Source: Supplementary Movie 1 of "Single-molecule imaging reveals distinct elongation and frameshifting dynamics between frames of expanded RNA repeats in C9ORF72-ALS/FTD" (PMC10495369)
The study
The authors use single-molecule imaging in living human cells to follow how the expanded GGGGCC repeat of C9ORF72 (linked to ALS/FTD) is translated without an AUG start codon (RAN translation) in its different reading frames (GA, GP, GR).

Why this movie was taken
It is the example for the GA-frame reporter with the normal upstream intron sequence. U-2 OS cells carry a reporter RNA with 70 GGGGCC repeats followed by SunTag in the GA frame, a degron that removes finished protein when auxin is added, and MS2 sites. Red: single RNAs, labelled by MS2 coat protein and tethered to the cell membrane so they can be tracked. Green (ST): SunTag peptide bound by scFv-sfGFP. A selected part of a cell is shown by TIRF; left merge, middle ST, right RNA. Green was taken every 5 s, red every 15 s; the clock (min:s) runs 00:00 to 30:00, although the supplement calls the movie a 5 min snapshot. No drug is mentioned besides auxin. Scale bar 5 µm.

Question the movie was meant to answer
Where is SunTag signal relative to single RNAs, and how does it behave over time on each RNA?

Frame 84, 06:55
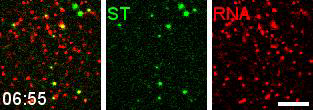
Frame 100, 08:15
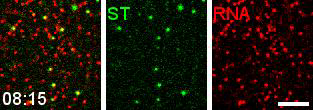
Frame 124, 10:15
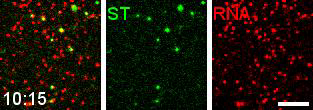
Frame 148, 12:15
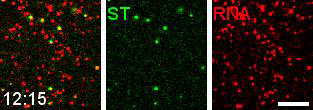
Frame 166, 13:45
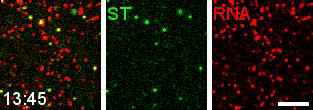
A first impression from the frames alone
Active spells have a surprisingly narrow duration. Seen: the spells scored with both a gradual onset and a sudden end last about 3.5, 3.75, 4, 4.25, 4.5 and 4.7 min, on different RNAs and at different times in the movie. Established: random on/off bursting would usually give broad, roughly exponential durations, while one ribosome's transit gives a characteristic time. Inference: each spell may be one ribosome, or one small group that entered together, crossing SunTag and the region after it, so spell length would measure transit and not a regulated on-state. Selection favours clear, mid-length spells, and very brief or very long ones were left out.

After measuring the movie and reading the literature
Some translation spells match one ribosome's travel time
On single disease-repeat RNAs in one cell, 10 of 15 complete, slowly brightening protein-making spells lasted 3.4 to 5.7 minutes, near the calculated travel time of one ribosome, but others lasted up to 22 minutes, so spells in general are not narrow in length.

Each green spot is protein being made on one RNA carrying the C9ORF72 repeat. The first reader saw spells that brighten slowly, stop suddenly and last 3.5-4.7 min, and proposed that their length is one ribosome's travel time. The tests that would settle this could not be run: spell length against coding length, many cells, and brightness against a single finished protein. Cause is therefore inferred throughout.

The evidence against general narrowness comes first. Among 27 spells whose start is visible, 20 complete ones run from 1.8 to 22 min (CV 0.85), and an exponential model is not rejected (p=0.14). Tracks shorter than 1.67 min were not counted, which favours a peak. In the gradual-onset subset, 10 of 15 complete spells last 3.4-5.7 min (p=0.024), but the subset was chosen after viewing.

The individual spells are real. Tracking with drift and field-jump correction finds seven clear ones on Movie 1 RNAs. Fits give 3.9-5.0 min from onset to end, but three other gradual spells gave 2.7, 8.2 and 9.7 min. In 7 of 7 the last drop takes one 5 s frame and the RNA remains; in 3 of 7 brightness had already fallen by about 30%.

Transit fits this cluster. From the paper's numbers, SunTag plus AID is about 863 codons and should take about 4.0 min at 3.6 aa/s; GA run-off has a median of 5.1 min. The calculation assumes the same tag cassette. Further ribosomes arriving before the first leaves would give the long tail. 'One ribosome' is weaker than 'one or a small group': 5 of 7 clear spells prefer two ribosomes, 2 prefer one, although fluctuation could imitate this.

Movie 2 repeats the shape at one GA site in two successive spells, but they last 5.7 and 6.6 min, so the duration did not repeat in any of three movies opened. Movies 5 and 6 could not test it. Some abrupt starts look like arriving RNA or mature protein.

The source paper plots such traces (Figs 1d, 2e) and measures run-off and fraction of time translating; I found no spell-duration distribution. Yan et al. 2016 already described a signal that rises, plateaus and vanishes after 6-8 min as one ribosome's passage and converted duration into speed. What is left is an application to RAN translation in a small sample: a new case of a known kind, of low interest.

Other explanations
1. Random on/off state with exponential duration: about 15%. For: CV 0.85 and p=0.14 over all spells; short spells under-counted. Against: among gradual-onset spells 1 end in 34 spell-min at 1.7-3.3 min, versus 10 in 35 at 3.3-5.7.
2. Selection of clear mid-length spells: certainly contributes. For: the larger list is much broader. Against as the whole cause: the cluster remains within it, though only p=0.024 in a chosen subset.
3. Bleaching, focus or tracking loss: about 5%. For: some two-step ends could be fluctuation. Against: neighbouring spots stay bright and RNA remains in 7 of 7.
4. Arrival or departure of mature protein or of a translating RNA: explains some abrupt-start spells (Movie 1 frames 46-123 and 227-280, red appearing with green; Movie 2 GA tracks 23 and 24 without red). Against for the ramped ones: slow rise on an RNA already present.

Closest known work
PMC4889334 (Yan et al. 2016, opened), nearest: SunTag on tethered mRNAs; on a poorly initiating Emi1 5'UTR reporter the signal appears, rises, plateaus and is abruptly lost after 6-8 min, assigned to one ribosome, with plateau intensity matched to one mature protein; duration converted to about 3 codons/s (n=44). Same: assay, trace shape, explanation, duration as transit. Differs: Emi1 reporter and not C9ORF72 GA RAN translation, other ORF, calibrated intensity. Left as new: only the application to RAN spells, and an untested hint of pairs of ribosomes.
PMC10495369 (source, opened in part): example traces and run-off; no spell-duration analysis found.
PMC13090027 (abstract only): SunTag imaging and modelling of initiation and elongation; not RAN.
Searches for RAN spell durations gave only the source or bulk studies.

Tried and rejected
Narrow durations as a property of all spells: rejected (CV 0.85, p=0.14). Strictly one ribosome in most short spells: not supported by the fits (2 of 7). A first multi-ribosome fit returned no output and was replaced by a lighter one. Movie 5 brightness is unusable for the rise because of drawn markers. Tracks on clock and label text in Movie 2 were ignored. Saturation and duplicated frames: not supported; bleaching: unlikely. Absolute ribosome counts: impossible on 8-bit display data without a single-protein standard.

